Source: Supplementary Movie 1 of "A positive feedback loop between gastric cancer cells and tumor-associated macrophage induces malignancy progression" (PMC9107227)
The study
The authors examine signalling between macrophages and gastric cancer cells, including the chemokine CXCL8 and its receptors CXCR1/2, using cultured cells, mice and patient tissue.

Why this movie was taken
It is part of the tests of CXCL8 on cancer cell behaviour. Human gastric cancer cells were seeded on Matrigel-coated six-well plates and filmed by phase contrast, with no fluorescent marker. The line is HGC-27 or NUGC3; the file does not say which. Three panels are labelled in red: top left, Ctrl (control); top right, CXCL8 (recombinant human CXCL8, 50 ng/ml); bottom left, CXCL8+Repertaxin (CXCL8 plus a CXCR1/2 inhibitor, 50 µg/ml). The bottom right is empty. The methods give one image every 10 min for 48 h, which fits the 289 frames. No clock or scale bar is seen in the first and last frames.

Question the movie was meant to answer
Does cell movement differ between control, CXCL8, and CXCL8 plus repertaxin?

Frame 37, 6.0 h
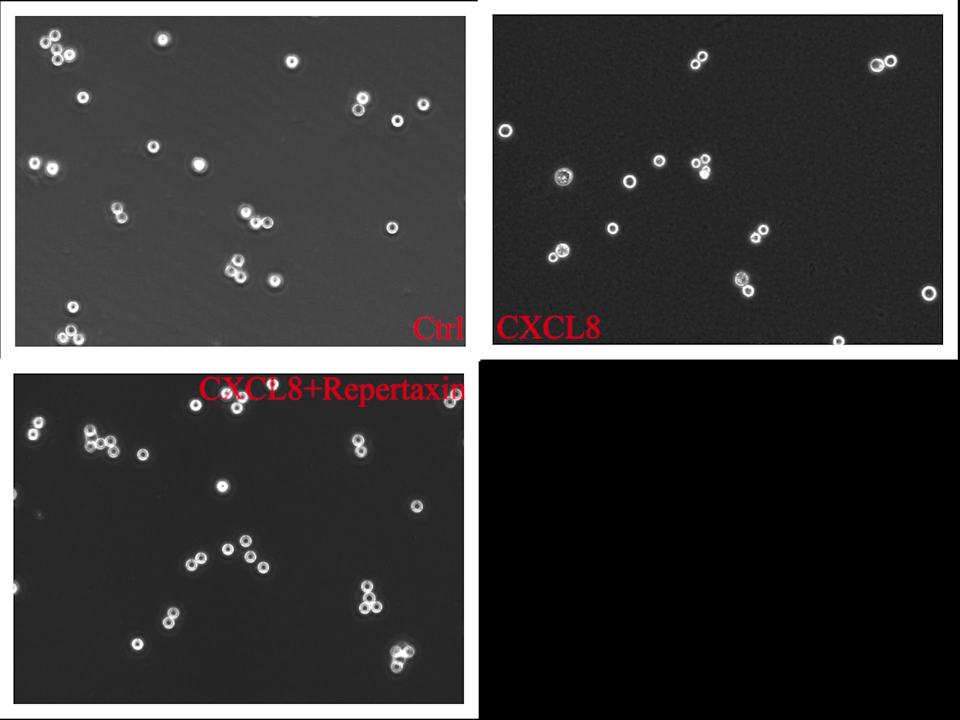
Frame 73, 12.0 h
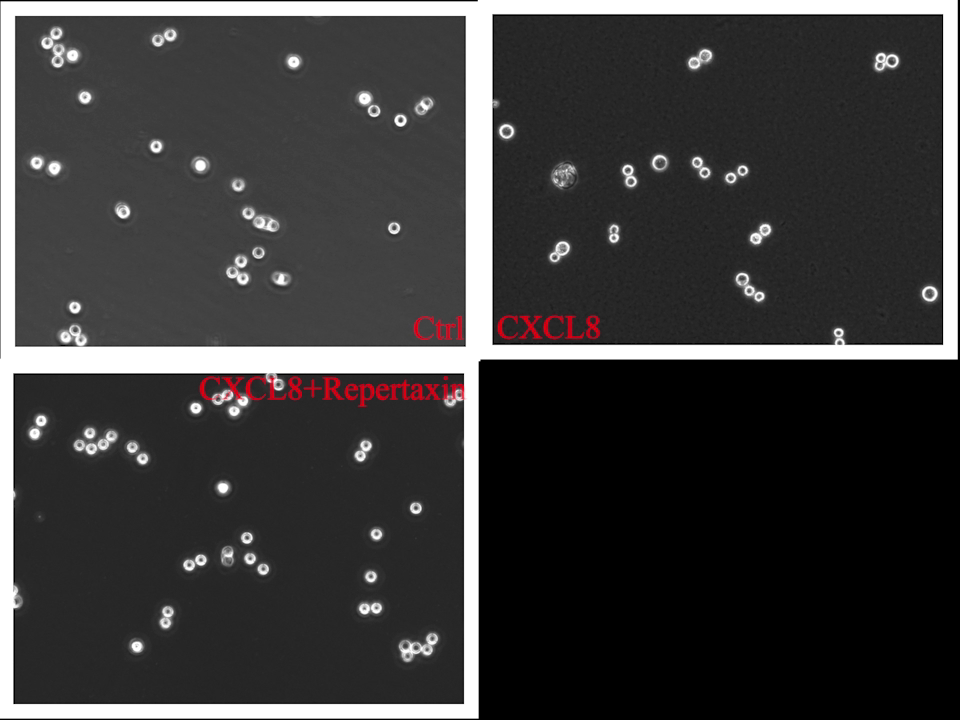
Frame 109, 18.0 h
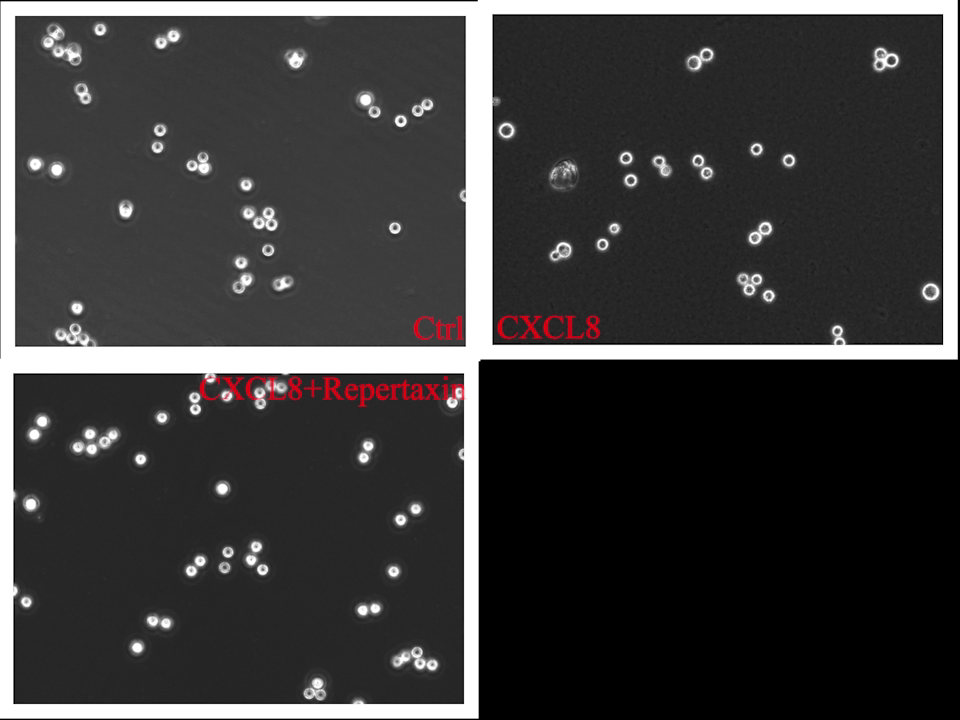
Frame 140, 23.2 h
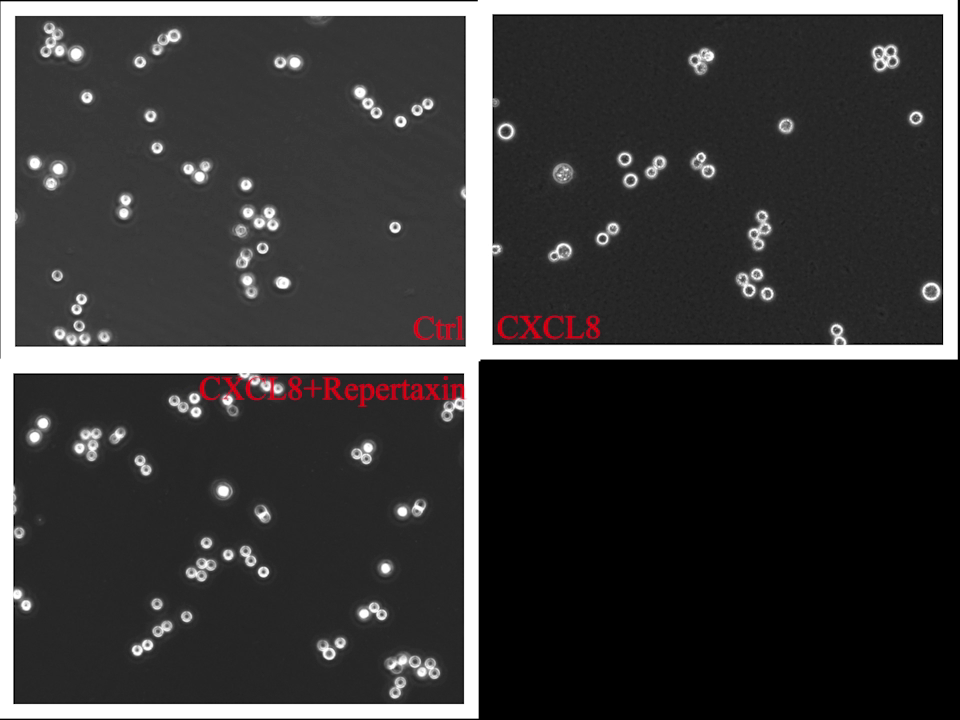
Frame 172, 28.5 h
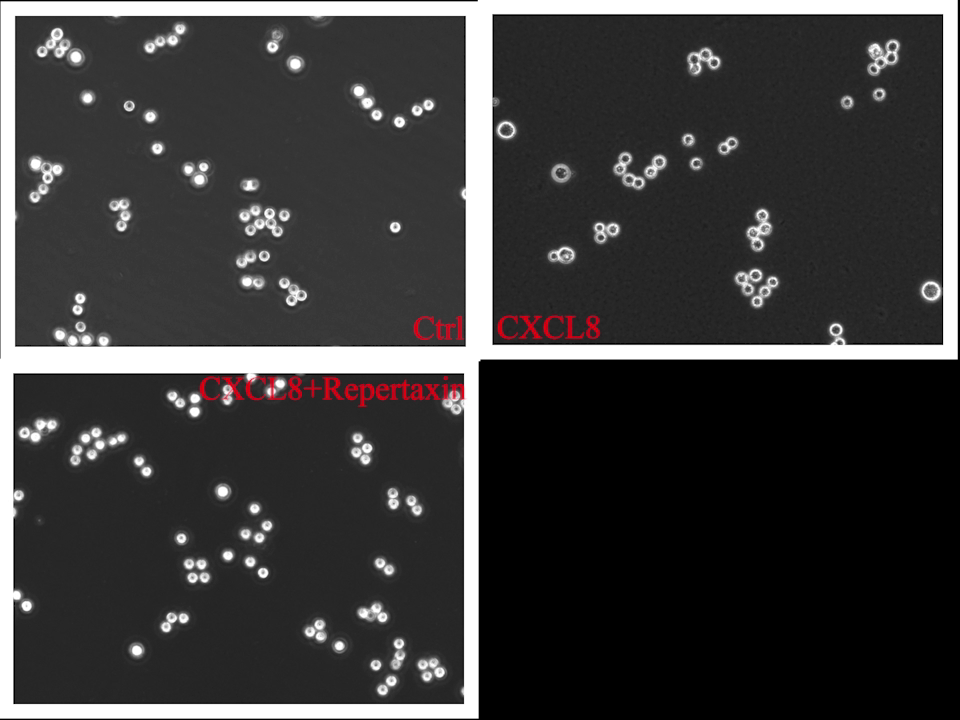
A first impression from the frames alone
Cells whose division comes undone return to mitosis on about the same schedule as cells that divide normally. Seen in frames: the control cell attempts division near 2 h, 18.2 h and 35.0 h, about 16 and 17 h apart. The repertaxin cell divides near 21 h, re-forms one body by 24.5 h and breaks into lobes at 36.7 h, about 16 h after its first division. Control lineages that divide cleanly also repeat about every 16 to 20 h. Established: in many non-transformed cells, cytokinesis failure triggers a p53- or Hippo-dependent tetraploid arrest. Inference: this line tolerates failed division without visible delay, so a lineage can pass repeatedly through multi-lobed mitosis. That is a possible route to aneuploidy, present without CXCL8. Nuclei are unseen.

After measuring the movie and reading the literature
Cells whose division reverses divide again, abnormally
In this gastric cancer film two newly divided pairs of cells collapsed back into one cell and split again into three or more lobes about 16 hours after their first division, as fast as normal cells, but only 4 of 10 such intervals counted are known to be that quick, so "no delay" is not a rule.

The rule proposed by the first reader, that cells whose division comes undone return to mitosis on the normal schedule, does not survive counting. Of ten intervals after a merged or multipolar division, four fall in the main clean range of 15.7 to 19.2 h, five are longer and one is undetermined; of twelve clean intervals, ten fall in it. The difference is not significant (Fisher p = 0.16, log-rank p = 0.23), but so small and hand-picked a sample cannot show equality. The tests that would settle the mechanism, with labelled chromatin, membranes and centrosomes, cannot be run on this film.

What is seen is still striking. In control, two newborn sisters stay in contact, then collapse into one body 2.7 h after splitting. It bursts into four lobes 15.8 h after the split, leaves one large and one small cell, and the large one becomes multi-lobed again 17.0 h later. In the repertaxin panel sisters merge after 3.2 h and the body becomes multi-lobed 15.7 h after its split. So two of two newborn pairs seen to merge early re-divided without visible delay. A third, merging 11.5 h after division, took 21.7 h.

Two further merged cells waited at least 25.5 and 32.8 h. Their starts are unseen and the partners may not be sisters, so they do not prove a delay. One clean sister pair also took 28 to 30 h.

Could the merged cells be two stacked cells? One control pair does stack for hours and then divides as two. Its outline is irregular (axis ratio 0.84), while merged cells are rounder (0.92 to 0.96). Area does not decide, lying between the two predictions, and the control cell was slightly oval before it ever divided. I still favour regression or re-fusion of sisters, at about 80% for the named cells. Ploidy, extra centrosomes and aneuploidy are inferred.

In Additional files 8 and 10 three chosen lineages repeat multi-lobed divisions, at 17.7, 21.7 and 26.3 h. Cases occur with and without CXCL8, so CXCL8 is not required; rates were not compared.

The paper passages read, and Figs 3, 4 and S2, treat the films as migration assays. The same sequence of regression, continued cycling, multipolar mitosis and rejoining lobes was filmed after chrysotile (PMC4891019), and multipolar division of polyploid gastric cancer cells is also published (PMC6721694). What remains is a clear, ordinary example in another line.

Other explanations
1. Stacking of two sisters that divide together. For: a control pair (x 125, y 203) overlaps on and off for hours and then divides as two; merged area falls between the fusion and stacking predictions. Against: rounder outline, no double ring over 12-13 h, unequal products. About 15% for the named cells.
2. Fusion of separate cells rather than regression. For: one merge 11.5 h after division and one of cells not seen to divide. Against, for the named pairs: sisters still in contact. About 15% within the merged reading.
3. Blebbing or death. Against: bodies stay intact and one lineage divides again after 17 h. Under 5%.
4. Failed division delays the cycle on average. For: 5 of 10 intervals longer than the main clean range. Against: log-rank p = 0.23, two slow clean daughters, and two long values that are lower bounds from unseen starts, possibly non-sisters. About 45%.
5. Treatment effect. Cases occur in control, in CXCL8 (files 8 and 10) and in CXCL8+repertaxin, so treatment is not required; rates were not compared.

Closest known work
Nearest, passages opened: PMC4891019. RPE-1 and LC-HK2 after chrysotile: daughters fuse back (one after 7 h), multinucleated cells progress to multipolar mitoses, and lobes often fuse again, including three to two. Same sequence. Differs: fibre-induced, other cells, chromatin labelled in LC-HK2; the passages read give no matched cycle times.
PMC6721694, passages opened: gastric MGC-803 and MCF-7; polyploid cells from slippage, cytokinesis failure or fusion divide in a multipolar way. Heat stress, with spontaneous slippage-derived cases in controls. Same tissue type and outcome.
Abstracts only: PMC3208627 (p53 loss and multipolar mitosis of tetraploid cells); PMC13325660 (viable spontaneous multipolar mitosis); PMC3741384 (repeated cycles despite incomplete cytokinesis in suspension).
Left as new: only a few timed, unlabelled examples in what is probably HGC-27 on Matrigel.

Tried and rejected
Automated interval extraction found 3 long intervals in control and 0 in repertaxin; not used, so intervals were read by eye. Automated merge detection by area increase (a check gave no output and a check finished one of two movies) gave mostly overlap and neighbour hits and only served to choose places to look. One control cell (x 198, y 162), multi-lobed near frame 83, was omitted because its earlier division is before the film. No merged lineage was timed in the main movie's CXCL8 panel. The area test did not separate fusion from stacking; the shape test did so well for the repertaxin cell, weakly for the control cell. Statistics in a check are exploratory and underpowered.

